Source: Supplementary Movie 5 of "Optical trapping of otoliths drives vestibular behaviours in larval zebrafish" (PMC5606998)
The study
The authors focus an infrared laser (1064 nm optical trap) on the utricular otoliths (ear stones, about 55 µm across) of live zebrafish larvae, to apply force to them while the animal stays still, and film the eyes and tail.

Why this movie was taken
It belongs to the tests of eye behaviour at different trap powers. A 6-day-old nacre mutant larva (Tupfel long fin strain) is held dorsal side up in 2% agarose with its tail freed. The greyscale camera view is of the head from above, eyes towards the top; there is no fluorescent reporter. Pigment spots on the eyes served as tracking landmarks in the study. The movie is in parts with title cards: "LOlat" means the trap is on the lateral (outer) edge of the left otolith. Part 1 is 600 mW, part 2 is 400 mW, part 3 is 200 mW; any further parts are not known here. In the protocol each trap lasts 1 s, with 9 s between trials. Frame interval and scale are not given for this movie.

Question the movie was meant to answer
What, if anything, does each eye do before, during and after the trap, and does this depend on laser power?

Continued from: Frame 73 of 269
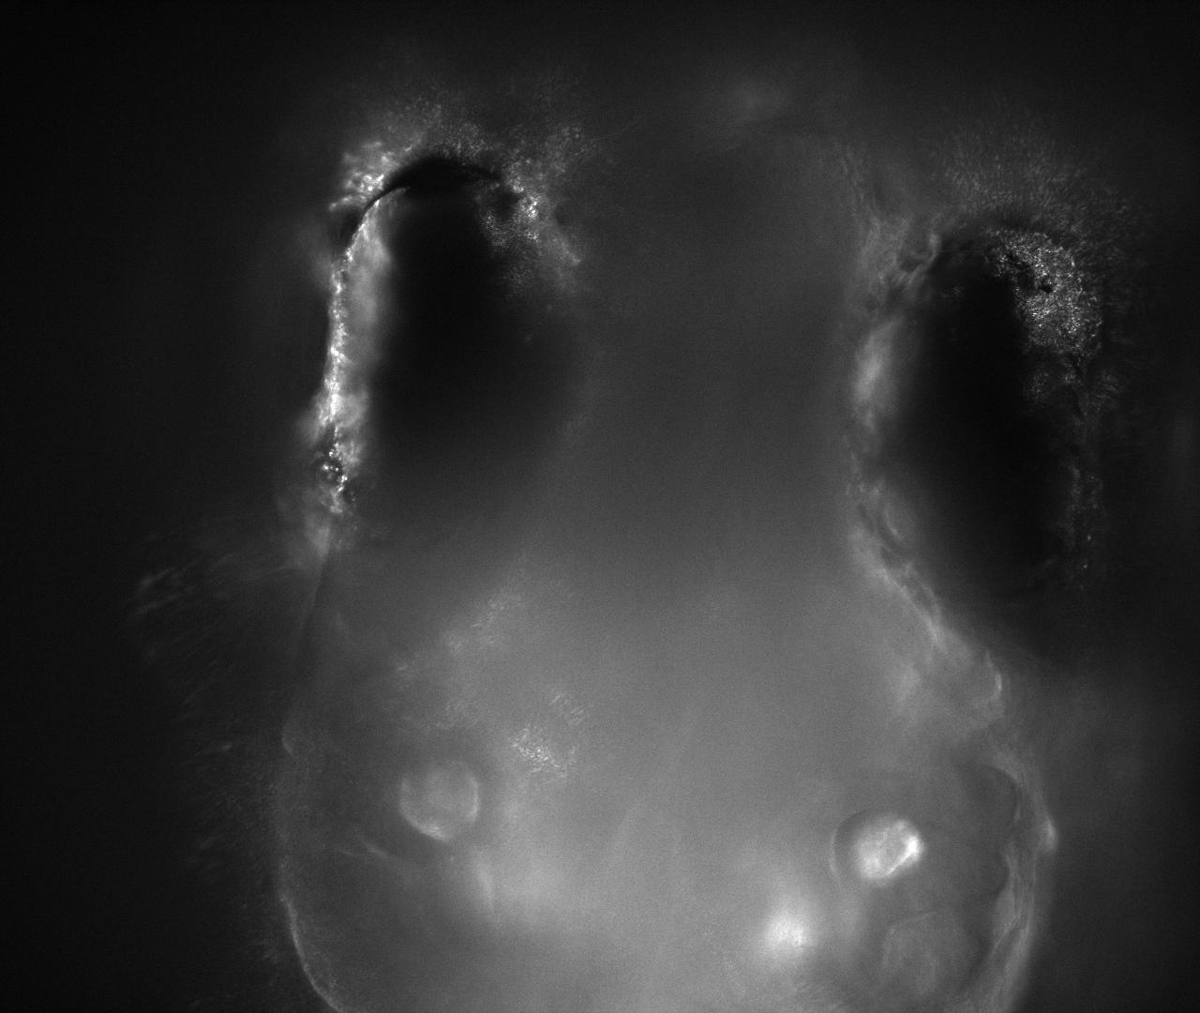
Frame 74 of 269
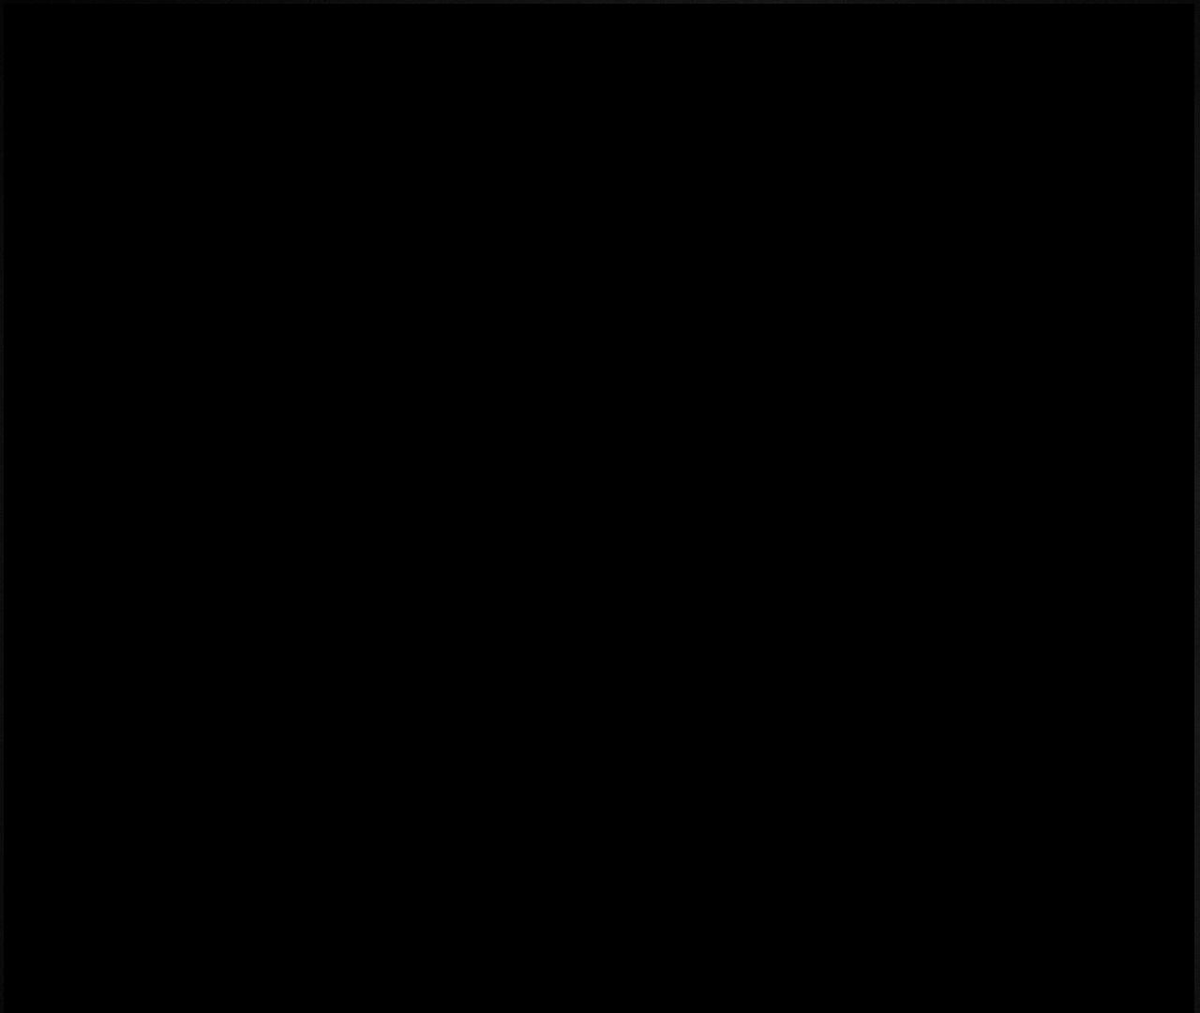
The larva cannot be seen here, so this frame says nothing about its eyes or otoliths. The whole view goes black in a single step, even the reflective iridophores, which no eye movement could cause; it is probably the edited break before part 2.

The part 1 record therefore ends with both eyes still partly rolled and on their way back. Whether the remainder is slow relaxation of orbital tissue, lingering drive from a gaze-holding integrator or a slightly different resting posture stays open. Because the cut hides an unknown time, the next part needs its own baseline.

If the reflex grades with force, 400 mW should shear the left utricle's bundles less and probably produce a smaller counter-roll in both eyes. A smaller response would not by itself exclude heating, since heating also falls with power.

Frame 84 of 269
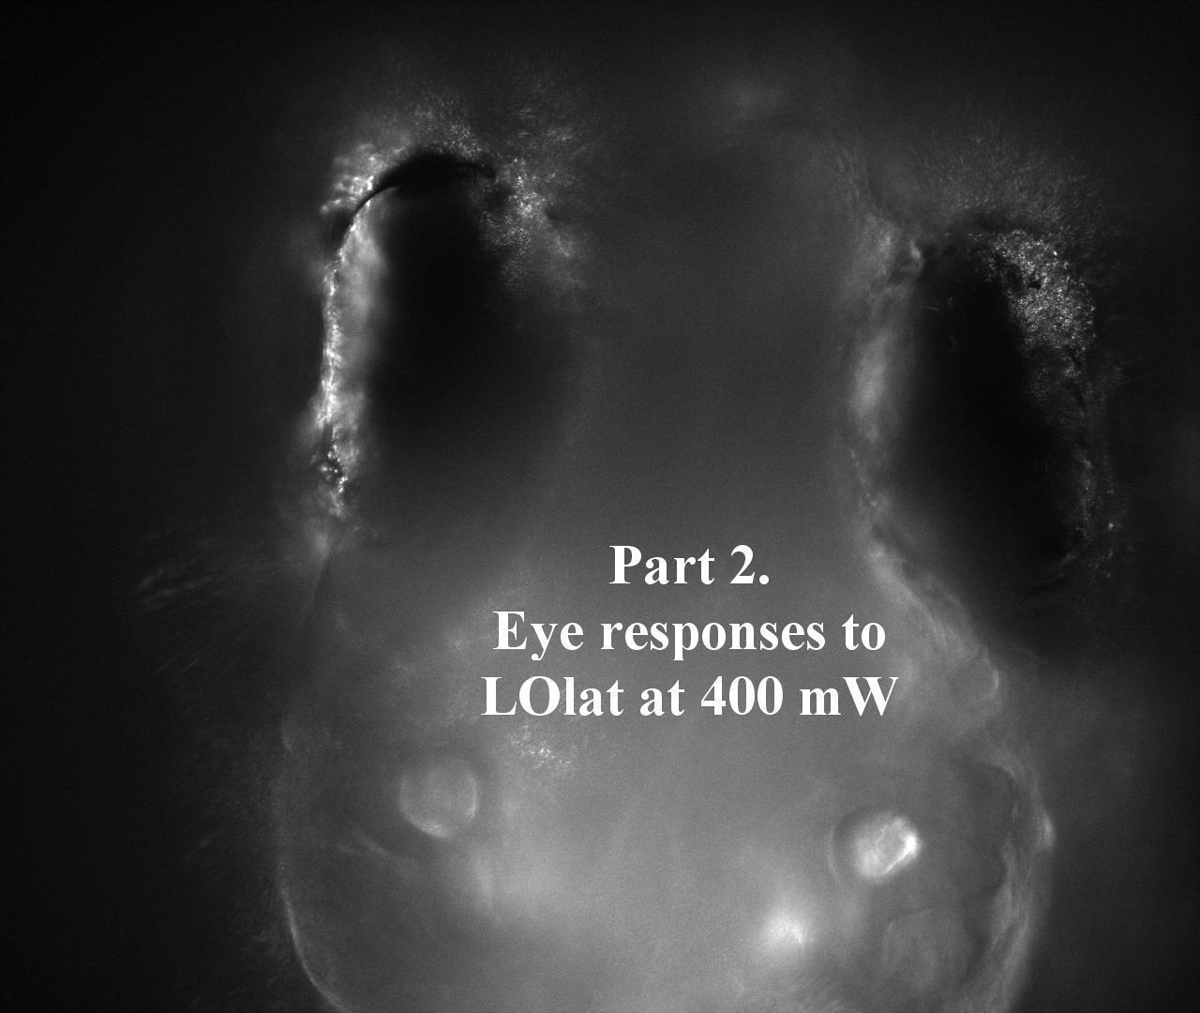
The larva is back in view before the 400 mW trial, and its two eyes differ in how they compare with the part 1 baseline. The left eye's outer iridophore edge and inner speckle have returned to their original places relative to the head, so its unfinished counter-roll relaxed during the hidden interval. The right eye has not simply relaxed: its pigment border and iridophore landmarks are turned several degrees, with the snout end of the eye swung toward the midline. That is a horizontal, nasalward change of gaze, most likely a saccade or slow drift during the cut, and the interval and order of trials are unknown.

The left otolith shows no laser sparkle, so its utricle is probably sending only resting drive to the eye muscles. The right otolith's bright edge is not evidence of trapping, since the trap is assigned to the left stone.

A single titled view cannot establish steadiness. Because resting gaze has changed, power comparisons should use each eye's rotation from its own part 2 baseline, not its absolute position.

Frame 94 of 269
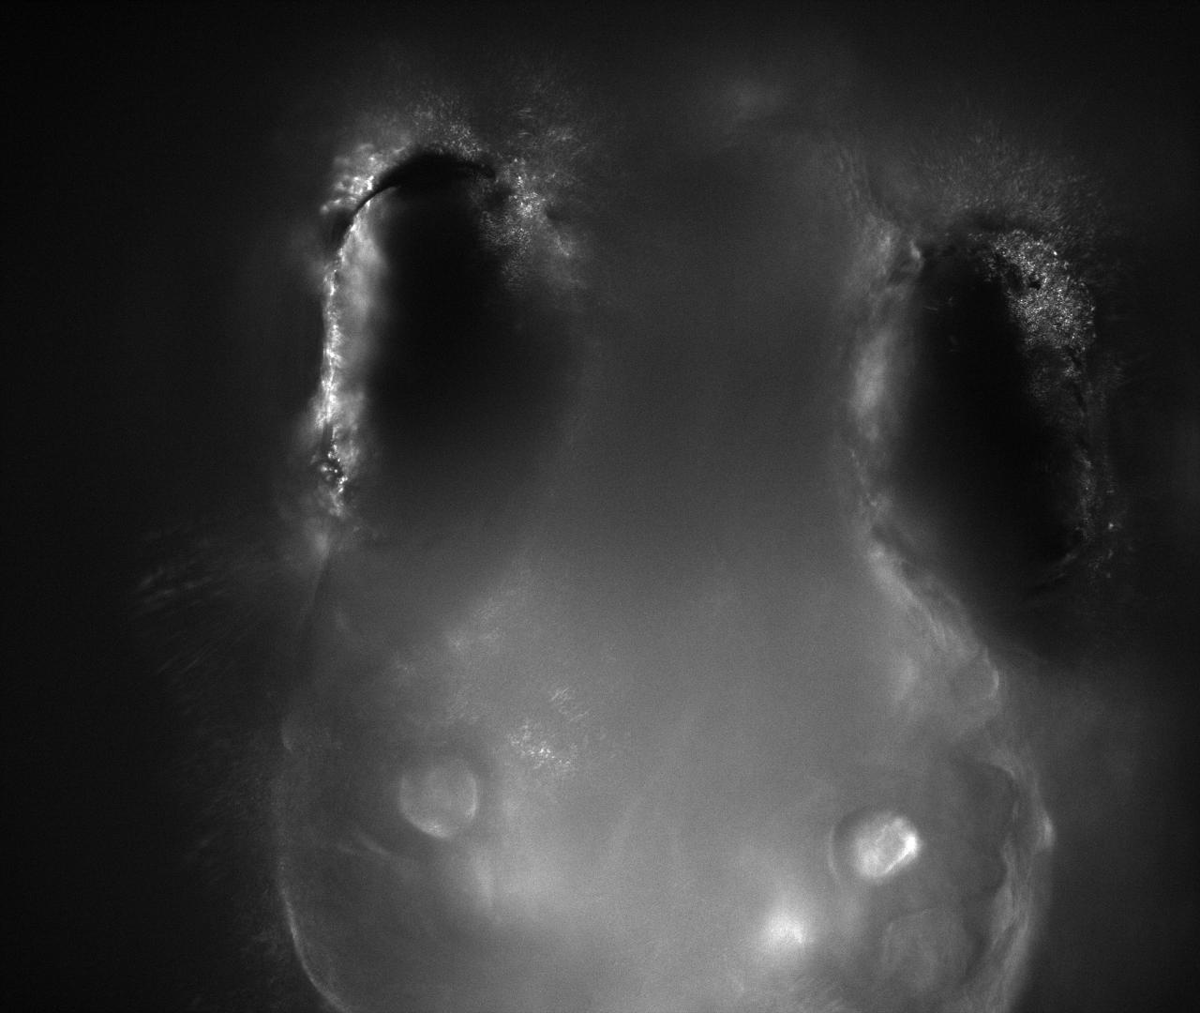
Steadiness before the 400 mW pull is still untested. Only the title has gone: the left eye's outer iridophore edge and inner speckle, the right eye's speckle patch, both otoliths and the skin outline are identical because the title card is a frozen image. The apparent stillness is not the larva holding its gaze, and it cannot show whether either eye is still relaxing from an earlier pull.

This view does fix the starting posture. The left otolith shows no laser sparkle, the left eye's inner speckle is visible much as it was before the first pull, and the right eye keeps its nasally turned gaze. Balanced left and right utricular drive probably sets this posture, though eye position cannot show firing directly. The effect of lower power is still untested.

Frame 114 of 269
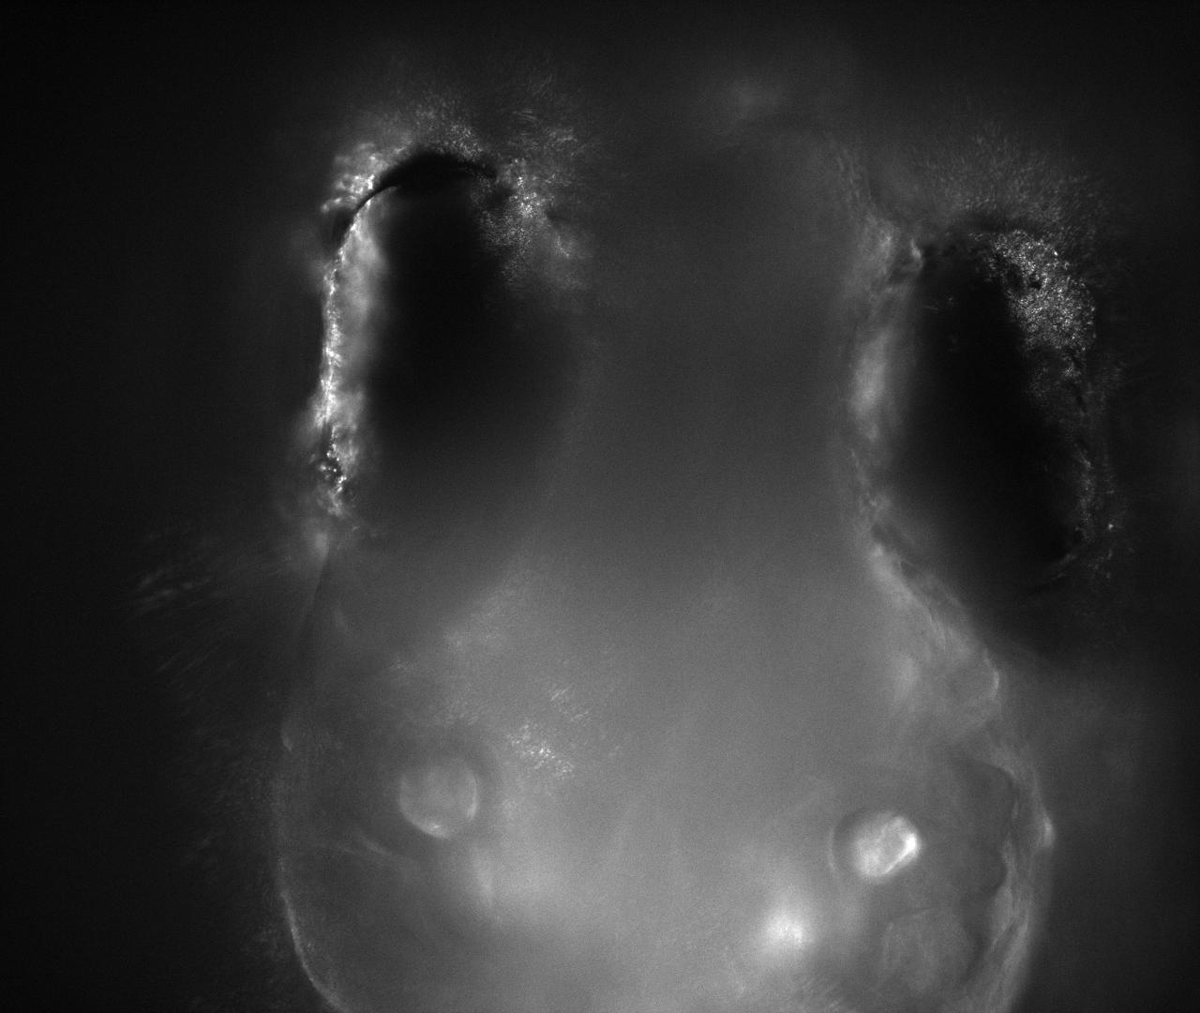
The larva holds its gaze, and the 400 mW pull has not visibly begun: the left otolith shows no laser sparkle, and the iridophore landmarks of both eyes, the right otolith and the skin stay in place to within about a micrometre.

This stretch is live, so it is the real part 2 baseline. The left eye's front-to-back position creeps very slightly, but neither eye drifts back along the roll direction as both did after the first pull. The present posture, including the speckle on the left eye's inner side and the nasally turned right eye, is therefore most likely resting posture; a very slow residual relaxation is less likely but not excluded.

The eye muscles are probably under steady tension from near-balanced vestibular drive. No spontaneous saccade or head jerk appears, so even a small counter-roll starting with the sparkle should stand out.

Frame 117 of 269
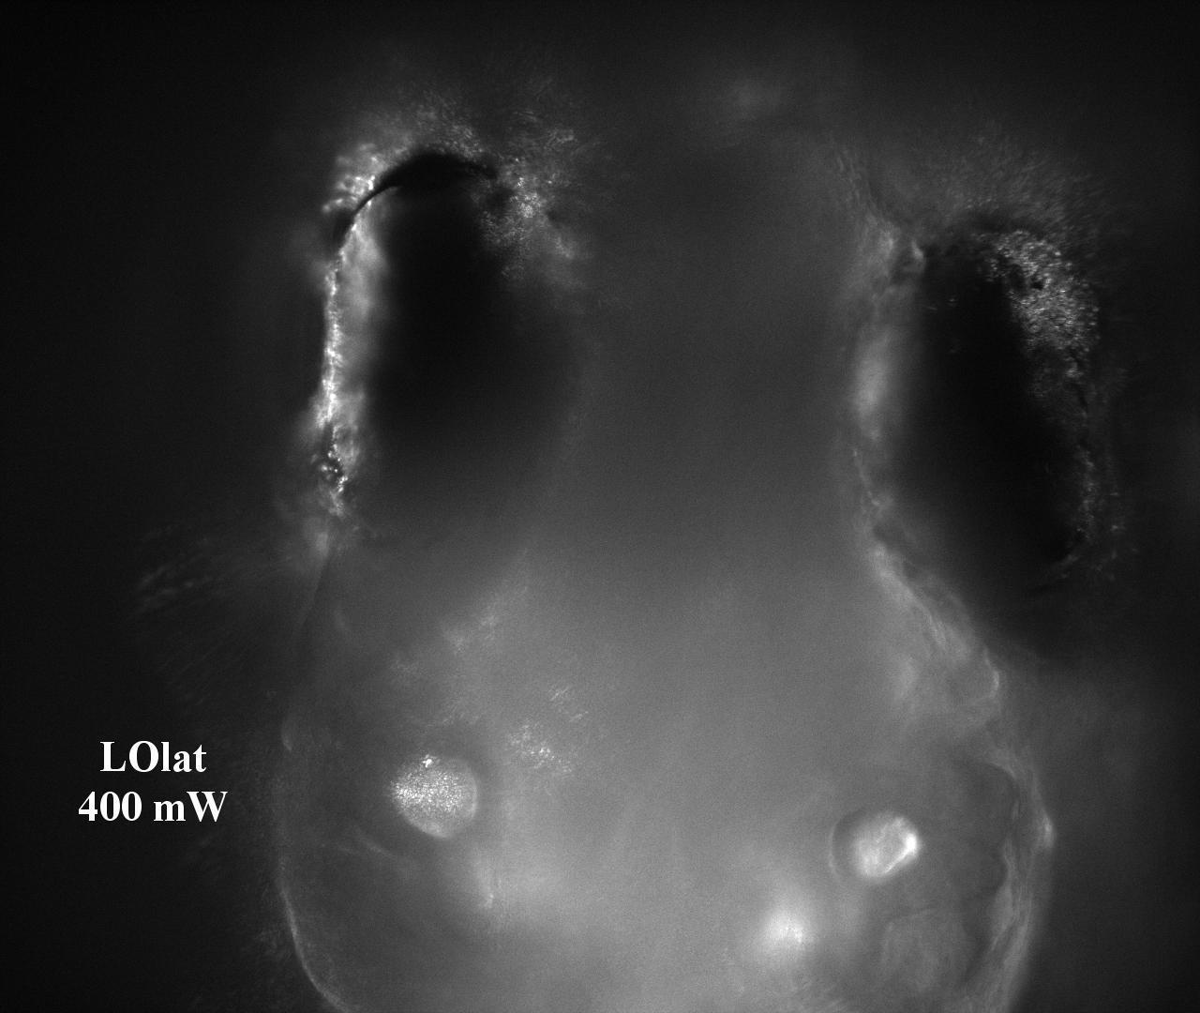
The 400 mW trap has just engaged the left otolith, and both eyes may be making the first small movement of a counter-roll. The left stone has no laser sparkle when the label appears, sparkles faintly one frame later and strongly in the latest frame, while the right stone is unchanged. The faint step probably means the laser came on partway through that exposure, so the utricle has been pulled for only about one to two frames.

In the latest frame, the right eye's iridophore patch looks slightly smeared and shifted outward, and the left eye's outer speckle perhaps a touch inward, with the skin and right otolith still. These changes are near the limit of detection, but their direction matches part 1.

If they continue, the hair cell, hindbrain and eye-muscle pathway probably starts about as quickly at 400 mW as at 600 mW. The size of the response, which tests power dependence, cannot be judged yet.

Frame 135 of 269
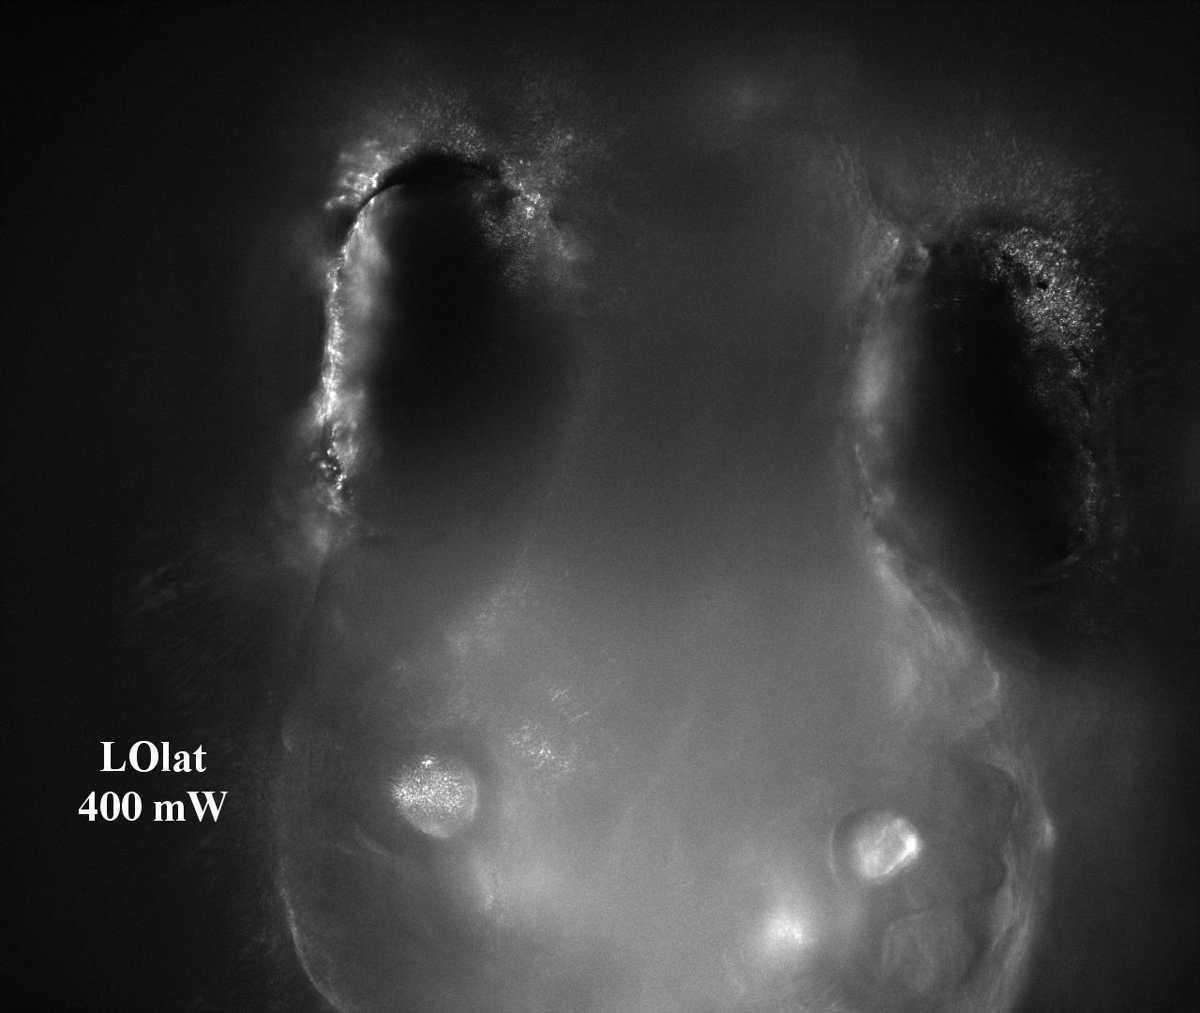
The 400 mW pull does drive a counter-roll, which confirms the tentative movement in the last note. The right eye's patch moves outward by about 6 µm and the left eye's outer edge inward by about 2 µm, the same directions as at 600 mW, with the skin and right otolith essentially still. Most of the movement is complete within about five frames. The left eye rolls less than half as far as it did at 600 mW, while the right eye's roll is only slightly smaller.

The right eye then holds about nine tenths of its roll while the left otolith keeps sparkling. The left eye does not simply hold: its outer edge slips back at the rear while its front edge and inner speckle stay inward, a slow nasalward turn of about half a degree. Horizontal gaze seems to be changing beneath the roll.

The right eye's held roll suggests that shear of the left utricle's bundles sustains vestibular and motor neuron firing with little adaptation. It also argues against slowly accumulating heat, though local heating that quickly levels off would fit. The sparkle has now lasted about twenty frames; if that is the 1 s trap, a frame is about 50 ms and roughly ten frames of the first trap were cut.

